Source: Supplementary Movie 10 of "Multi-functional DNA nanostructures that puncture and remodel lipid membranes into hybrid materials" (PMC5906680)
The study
The authors use single-molecule fluorescence microscopy to study how synthetic DNA nanopores carrying cholesterol anchors interact with lipid bilayers. The system is cell-free: DOPC membranes resting on a PEG polymer cushion on glass.

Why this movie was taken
It examines a lipid nanotube on the membrane surface together with a small water-soluble dye. Membranes were incubated with 5 pM of the three-cholesterol nanopore NP-3C labelled with Alexa Fluor 647 (green), then briefly with soluble sulforhodamine B (SRhoB, magenta); excess dye was removed before imaging. Overlap of the two colours appears white. Imaging was dual-colour TIRF at 40 frames per second. Left panel, 'raw data': overlay of both channels. Right panel, 'localisations': single-molecule positions of both colours, accumulated over time into a superresolution (TALM) image, so this panel fills in as the movie runs. The printed clock runs from 0 to 7 s. Scale bar 1 µm.

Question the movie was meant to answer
Where are the nanopores and the dye found relative to the nanotube and to each other, and how do their signals behave over time?

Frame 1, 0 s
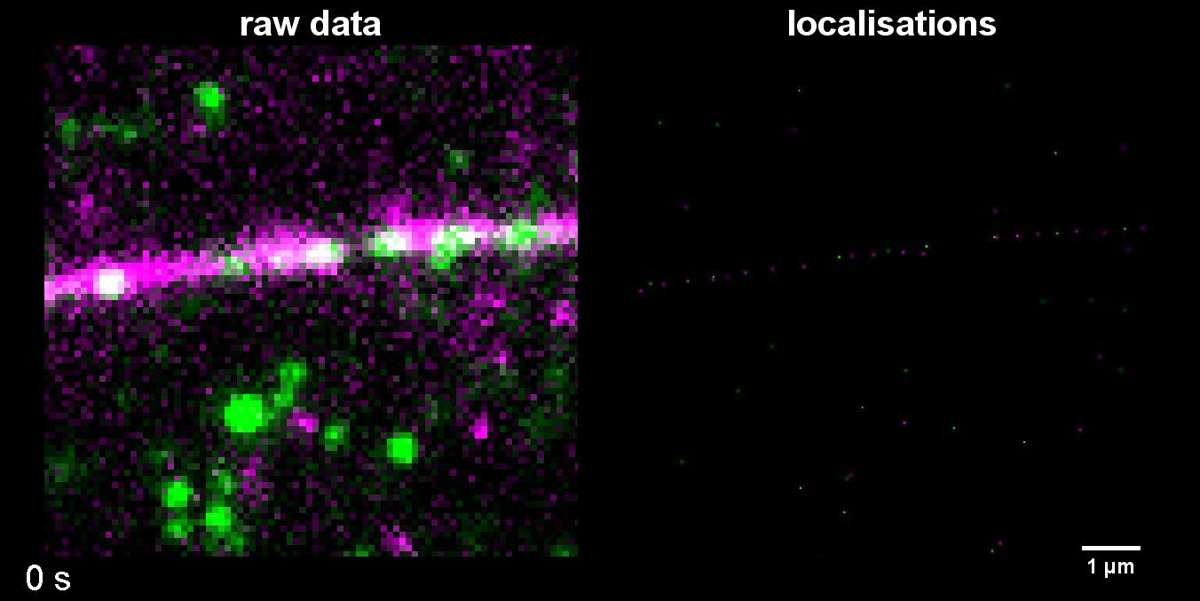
This is a cell-free membrane: a fluid DOPC bilayer on a PEG cushion, with a lipid nanotube running along its surface and out of view at both sides, so its two visible ends are not true tube ends and material can pass beyond them. NP-3C is a DNA barrel enclosing a water-filled channel. Its three cholesterols insert into the lipid and hold the charged DNA at the membrane, where it can diffuse or, if it spans the bilayer, open a path for small solutes. SRhoB is a small, charged, water-soluble dye that should cross intact lipid poorly and wash away unless something retains it. The test is whether the dye is held in the nanotube, how the pores are placed relative to it, and whether either signal moves or fades.

At the start, SRhoB already fills most of the nanotube's visible length, with one dim gap, while the surrounding bilayer carries only scattered dye spots. Dye in the aqueous lumen would explain this retention after washing, probably having entered through pores, but adsorption to the tube's lipid or entry through open ends or defects could look the same. Several NP-3C spots coincide with the dye-filled tube, and others sit on the bilayer away from it; the brightest may be clusters. Overlap shows proximity within the diffraction limit, not insertion or transport; in the raw overlay NP-3C also appears about 0.1 µm to one side of the dye line, probably because the two channels are not exactly aligned. The first localisations of both species already trace the tube as a narrow line.

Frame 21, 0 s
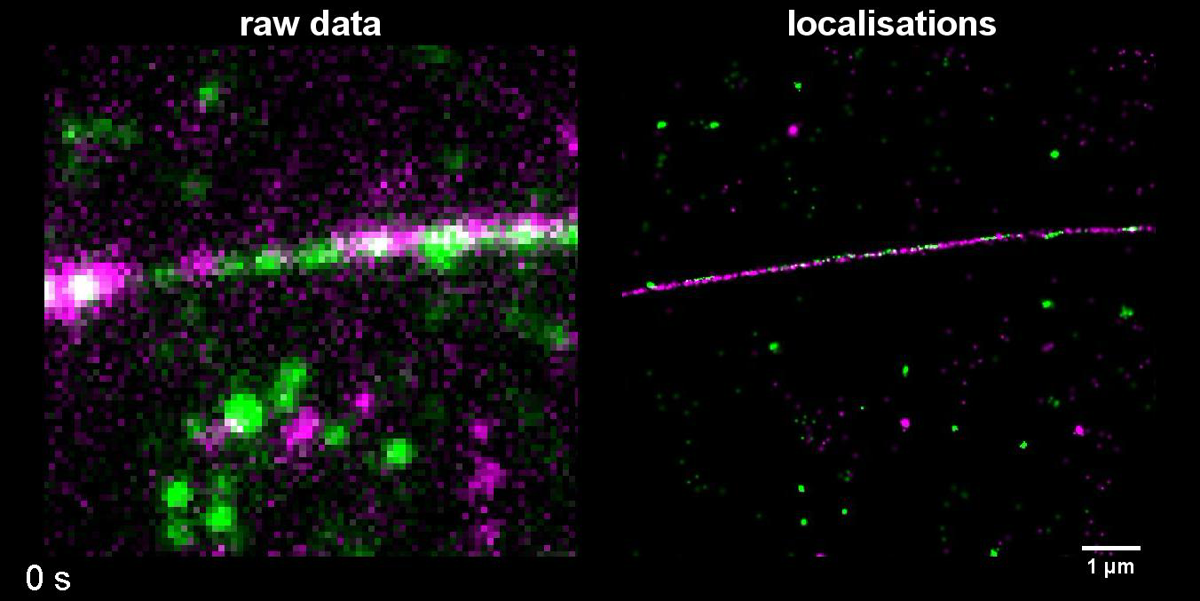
SRhoB is moving rapidly along the nanotube. Its bright stretches merge, split and leave gaps in different places within a fraction of a second, so the gap I noted at the start was momentary and the dye is not a steady filling. A modest number of dye molecules shuttling along a one-dimensional track would produce this. Accumulated SRhoB positions form a thin, nearly continuous line, showing that the dye stays confined to the tube axis as it moves. Freely diffusing dye should smear over several micrometres in one 25 ms exposure, so these shorter patches hint at slowing, perhaps by contact with the lipid wall; lumen and wall still cannot be told apart.

NP-3C shows two behaviours. Its spots on the tube shift and reappear along the same line, although one stays put while dye comes and goes around it. Most bright spots on the flat bilayer hold position, probably pinned pores or clusters. No lasting loss of either signal is evident yet.

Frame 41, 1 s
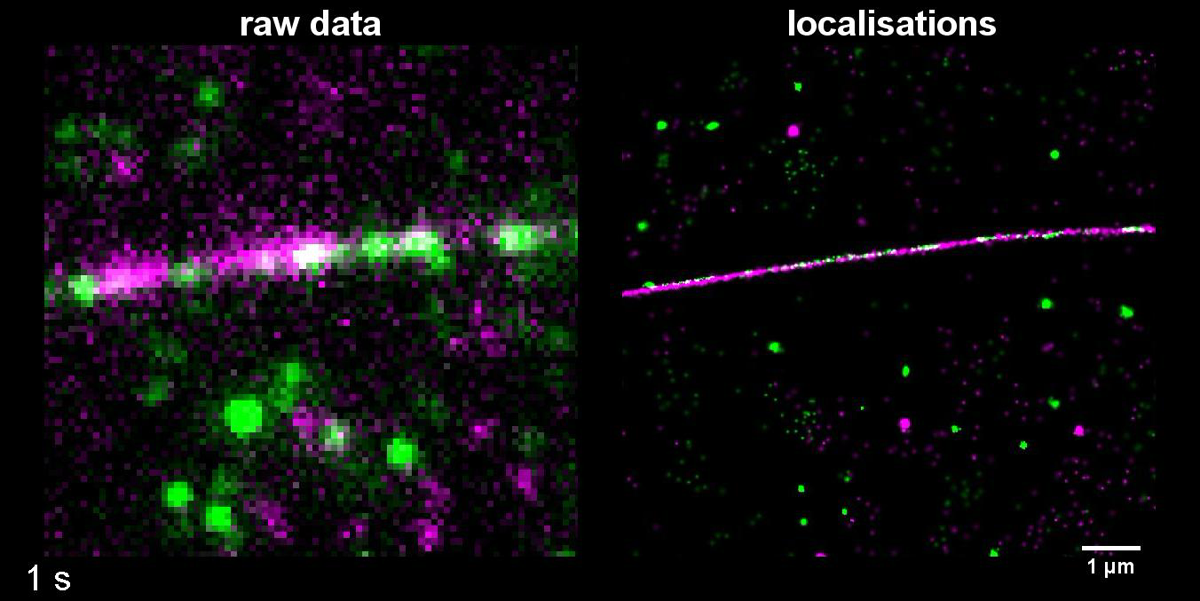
SRhoB keeps redistributing along the nanotube without visibly draining out. Dye first gathers towards both visible ends, then the end patches thin and it reappears along the middle, all within about half a second. Diffusion along a narrow track explains this without directed flow. The accumulated dye line becomes more continuous but hardly wider, so molecules reuse one path. That fits a lumen, but dye moving on the wall remains possible.

NP-3C does not carry the dye with it. The persistent pore spot is bare in one moment and overlapped by dye in another, so dye passes it rather than binding stably. That spot also comes apart into two: one NP-3C stays pinned about 0.2 µm off the tube axis, on the adjoining bilayer or at a contact point, while a brighter one on the axis slides roughly 0.4 µm towards the middle of the tube. A pore on the tube is thus mobile where its neighbour beside the tube is not.

On the flat membrane, the brightest NP-3C spots stay pinned, but one loose cloud of positions now spans almost 1 µm, probably a pore diffusing within a restricted patch. SRhoB there is brief and scattered, unlike the sustained signal in the tube.

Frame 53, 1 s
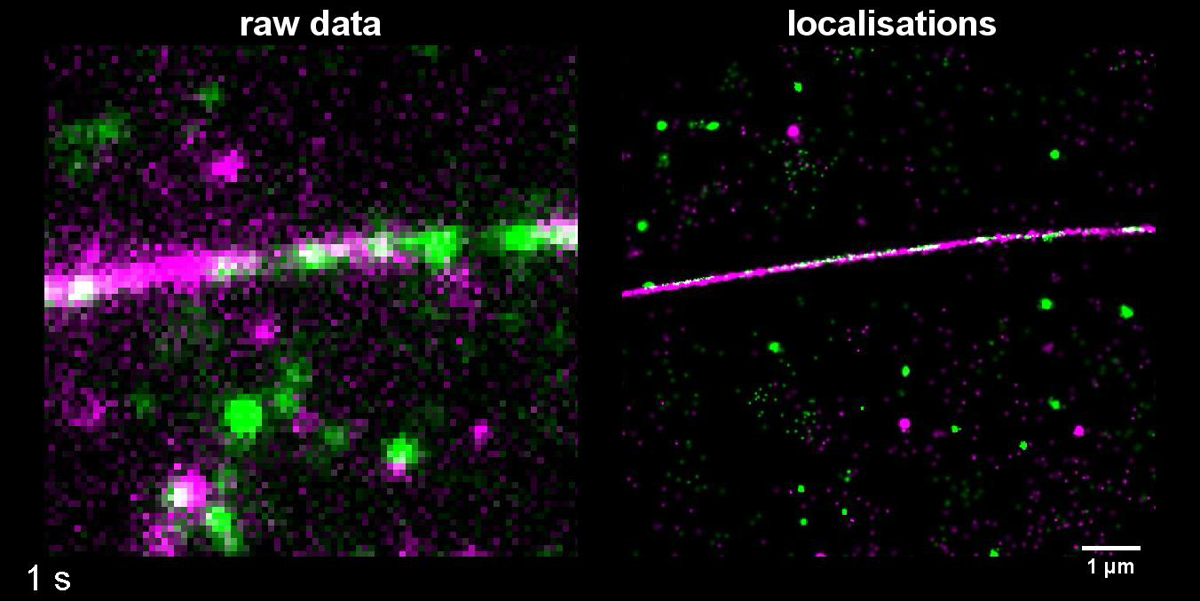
SRhoB keeps shuttling along the nanotube with no net loss. Patches break up and rejoin within about 50 ms, and by the end of this interval much of the dye lies in one long stretch that reaches towards the persistent NP-3C spot. The pinned NP-3C there does not move while overlap comes and goes, and the brighter one on the axis returns to it. Elsewhere along the tube, pore signals change position much faster, probably because several NP-3C diffuse along it; their individual identities cannot be followed.

On the flat bilayer, a fixed dye spot lingers about half a micrometre from the nearest pinned pore, and in the last two frames a bright dye spot settles within about 0.2 µm of another one. This could be brief binding or a chance encounter; it is not evidence of transport. Such compact spots suggest SRhoB molecules slowed by the membrane, since free dye would blur out, so adsorption to the tube wall remains a serious alternative to a filled lumen.

The loose NP-3C cloud has spread. It does not match the raw spots cleanly, but NP-3C localisations are shifted from the raw spots by up to about 0.4 µm, probably a correction between the two channels, so the mismatch does not argue against a mobile pore.

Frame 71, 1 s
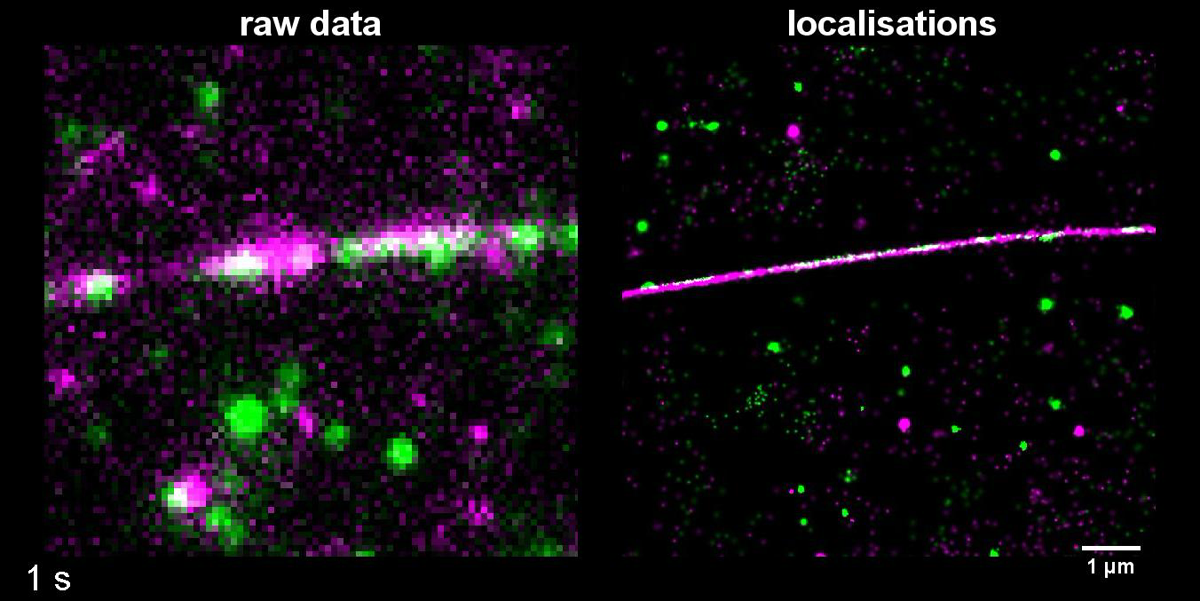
SRhoB and NP-3C now separate clearly along the nanotube, which argues against the dye being carried by the pores. For about a quarter of a second, dye dominates one half of the tube and later also gathers at the far end, while the stretch between shows mainly NP-3C as a nearly continuous line, probably several pores diffusing fast. Dye then spreads over much of this stretch by the last frame, when the other half opens a gap. That last rearrangement covers about 1–2 µm in some 75 ms. If the same molecules moved, they were probably faster than typical lipid diffusion in DOPC, which modestly favours the lumen over a lipid-bound dye; individual molecules cannot be traced.

The persistent NP-3C spot briefly loses its dye overlap and regains it, again without moving.

On the flat bilayer, dye touches the brightest pinned pore only transiently. Beside another, however, it stays throughout, so that contact looks like a trapped or adsorbed dye rather than the brief encounter I allowed for.

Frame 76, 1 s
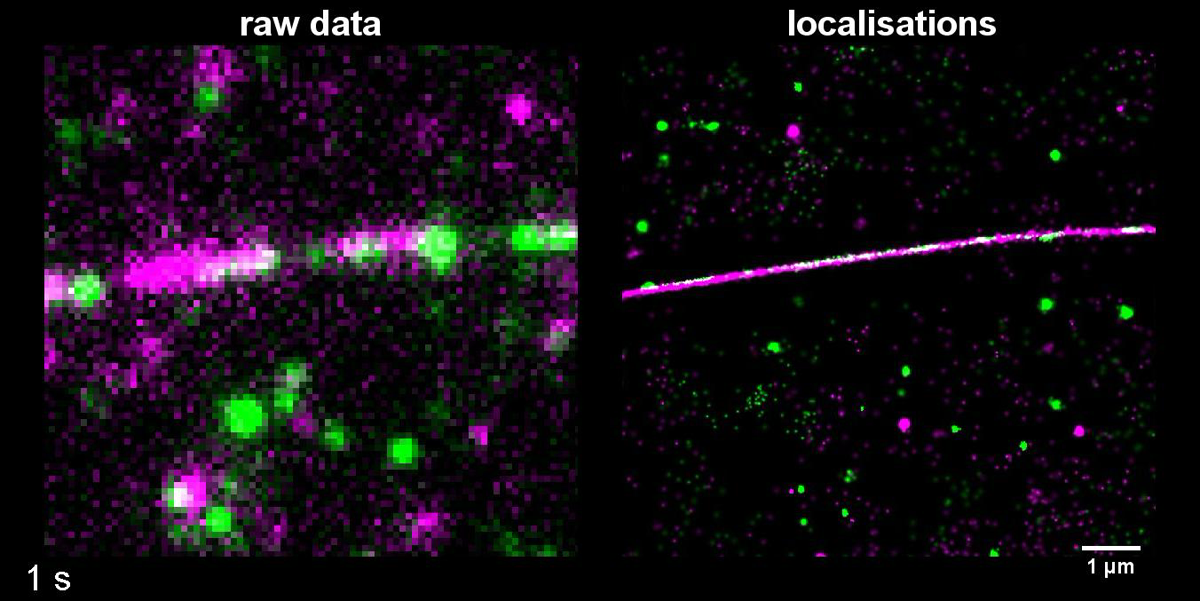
SRhoB moves along the nanotube independently of NP-3C, and here the two shift in opposite directions. A dye patch in one half of the tube first holds its place, then within about 50 ms spreads a micrometre or more towards the near end, briefly joining the dye there before a gap reopens. Meanwhile the pore signal within that patch goes from its outer side to its inner edge, a shift of only a few tenths of a micrometre. A faster, freer solute beside a slower lipid-anchored pore would look like this, which fits dye in the lumen, though dye molecules exchanging places could mimic it.

Another NP-3C farther along and the persistent spot stay put, bare at first and then overlapped as dye reaches them, so the pores do not visibly block dye passage.

On the flat bilayer, one dye spot lasts only about 50 ms, while the dye beside the pinned pore remains, probably adsorbed or trapped. Neither species shows net loss.

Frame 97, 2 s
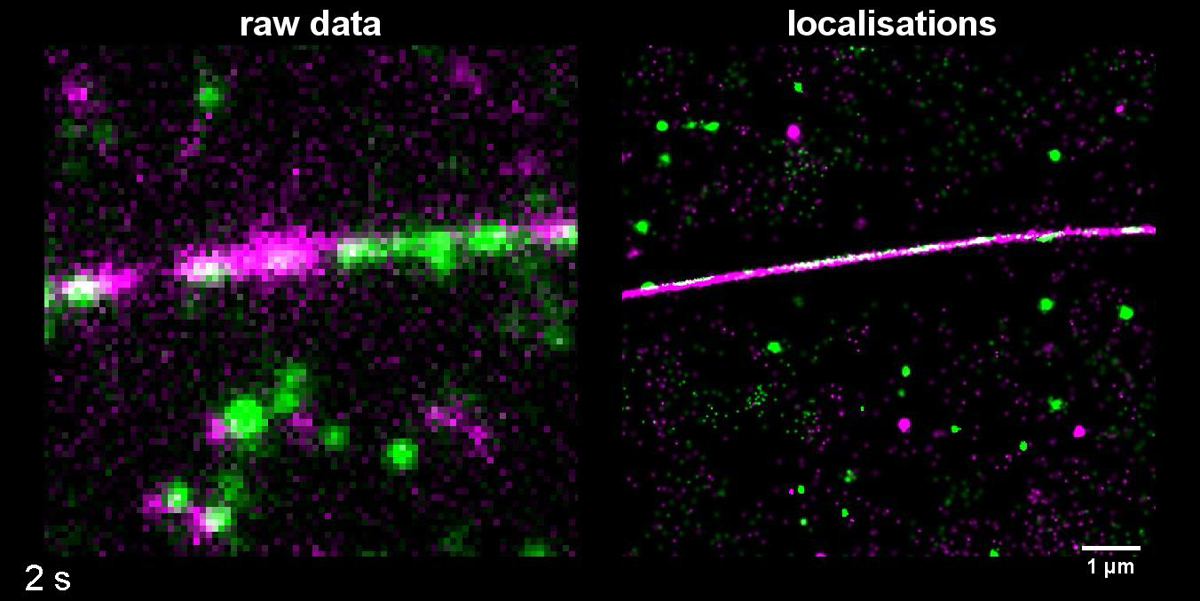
SRhoB lets go of the pinned NP-3C spot on the flat bilayer where I called it trapped or adsorbed. The dye stays there for most of the interval, stretches away from the pore, then is gone within about 75 ms, leaving NP-3C bare and in place; the whole contact lasted about 1.1 s. Weaker dye spots then appear nearby, a few tenths of a micrometre or more from neighbouring pores rather than on them. This fits reversible retention at or beside a pore. Bleaching, or a sticky site that happens to lie there, could also explain it.

In the nanotube, SRhoB stays mostly in one half for roughly half a second. Its 2–3 µm patch shifts back and forth around an NP-3C spot that moves only a few tenths of a micrometre, while the other half, including the persistent spot, shows mainly NP-3C. Freely diffusing dye in an open lumen should even out sooner, so this weakens my speed-based preference for the lumen: the dye may be slowed by the wall, or hindered by local constrictions.

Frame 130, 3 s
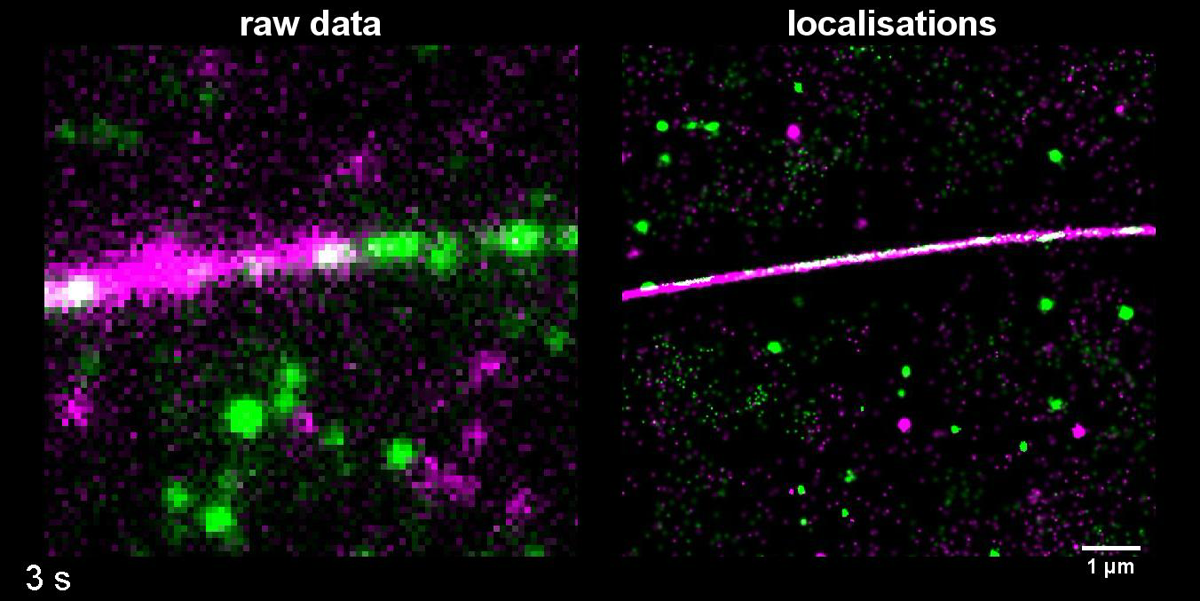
SRhoB re-enters the half of the nanotube it had largely vacated, then withdraws, all within about 0.8 s. Dye first reaches the persistent NP-3C spot and the far end while a gap remains behind it. It then spreads over nearly the whole tube and finally packs back into the opposite half, leaving mainly NP-3C behind. Because dye crosses in both directions, any constriction I suggested cannot be a lasting barrier. Random shuttling by a small number of retained molecules is the simpler explanation, still compatible with lumen or wall.

NP-3C moves too, but more slowly and on its own course. In the last 0.2 s the bright pore on the tube axis leaves the persistent spot and slides about 0.8 µm towards the middle, up to another pore, while the pinned one beside the axis stays put. Overlap with dye at that spot therefore marks passage rather than stable binding.

On the flat bilayer, dye near the lower pinned pores leaves early on and NP-3C remains, which fits brief contacts. Dye spots also appear away from any visible pore, so SRhoB probably adsorbs weakly to lipid itself. A loose cloud of NP-3C positions thickens beside the tube, where faint shifting signal suggests a mobile pore.

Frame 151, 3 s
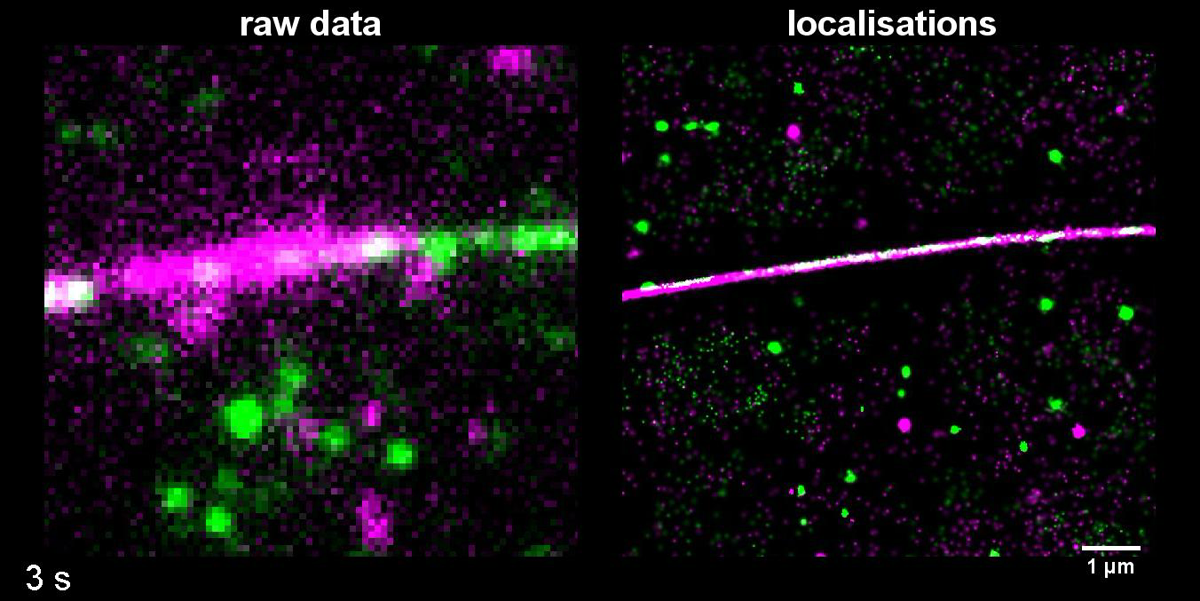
SRhoB favours the same half of the nanotube again for about half a second, with brief forays beyond it. Dye reaches the far end while the stretch between stays mostly NP-3C, thins out, shows up weakly there again and is largely gone by the end. The far half therefore stays accessible, but this recurring bias is hard to explain by chance alone; local wall affinity or a wider segment might hold dye longer. The dye-rich stretch is also the one with the fewest pores, so crowding or charge repulsion by the DNA is another possibility.

The NP-3C at the near end is briefly bare, then overlapped again while it wanders only a few tenths of a micrometre. Over the first 0.25 s, the bright pore that had slid towards the middle returns about 0.8 µm to the persistent spot, where the pinned one had stayed, so pores on the tube also diffuse back and forth.

On the flat bilayer, dye signals pass within a few tenths of a micrometre of one pinned pore and later of the pair beside the brightest pore, each for 75 ms or less. Two other dye spots hold fixed positions about 0.5 and 1 µm from the nearest pores, so SRhoB adsorption is not always brief and probably includes stickier membrane or cushion sites that need no pore.

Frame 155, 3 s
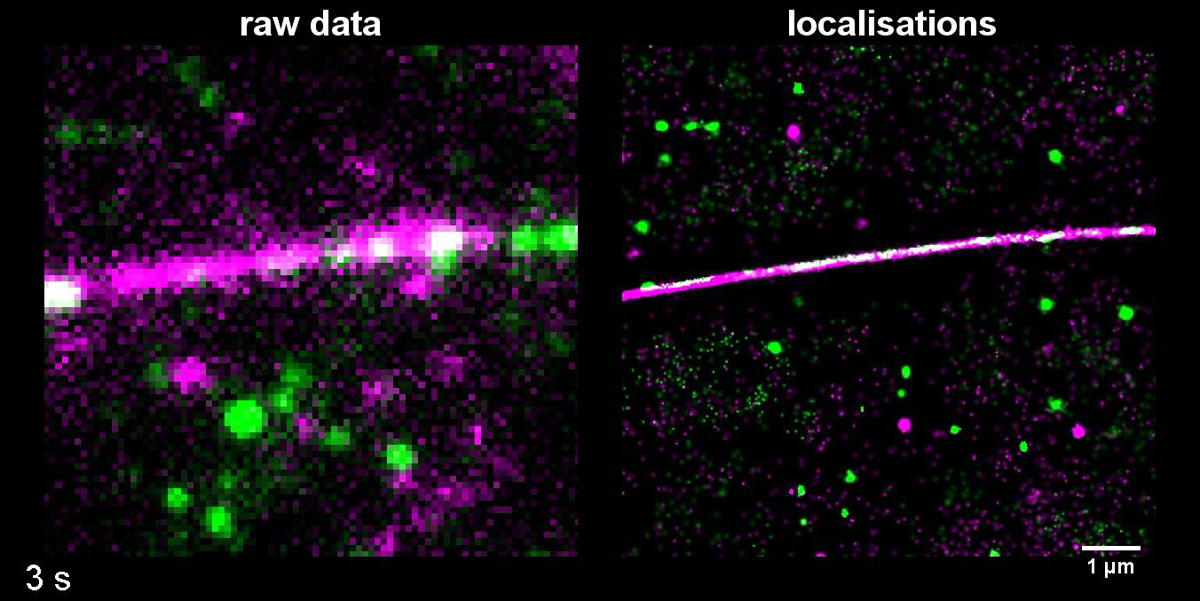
SRhoB spreads along the nanotube again, from its favoured half to the persistent NP-3C spot. That spot is nearly bare at first and strongly overlapped within about 100 ms, without moving. The far end briefly gains dye and then returns to mainly NP-3C. The near-end pore is bare for one frame, then overlapped again, so dye still exchanges past stationary pores with no clear net loss.

On the flat bilayer, a dye signal beside the tube drifts away from it and becomes a compact spot next to a faint NP-3C, covering nearly 1 µm in 100 ms. If this is one molecule, it moves about as fast as a lipid in DOPC, so SRhoB is probably adsorbed to the bilayer and mobile there. It may have escaped the tube, but its origin is unresolved. Another dye signal drifts towards a pinned pore, while the dye beside the brightest pore's neighbours stays put.

Such mobile adsorbed dye makes transport along the tube wall more plausible, and weakens my speed argument for the lumen.

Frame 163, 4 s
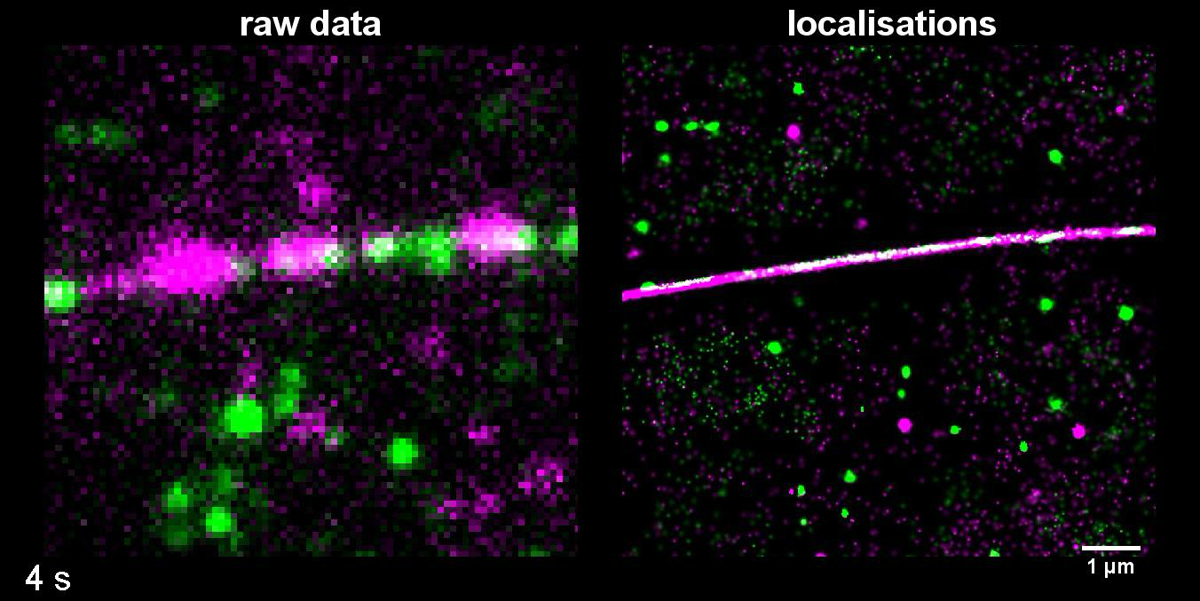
SRhoB leaves the persistent NP-3C spot on the nanotube while dye remains on both sides of it. Dye covers that spot at first, then reaches the far-end pore within about 75 ms. Shortly afterwards the persistent spot is almost bare, flanked by dye in the favoured half and at the far end. By the end, dye forms separate patches with NP-3C between them, and both end pores have largely lost their overlap. NP-3C keeps its main positions apart from the near-end pore edging a few tenths of a micrometre towards the limit of view, so the dye is redistributing independently rather than riding with the pores. The accumulated dye line barely changes, as expected if molecules keep reusing the same track.

On the flat bilayer, a bright SRhoB spot appears for about 25 ms beside one pinned pore, and another near the pair beside the brightest pore for slightly longer. Once the offset between the two channels, about 0.3–0.4 µm here, is allowed for, neither clearly sits on a pore, so these look like passing dye rather than binding. The dye that drifted beside a faint NP-3C fades from there within about 75 ms. A weak dye spot near the pair lingers, consistent with a stickier site.

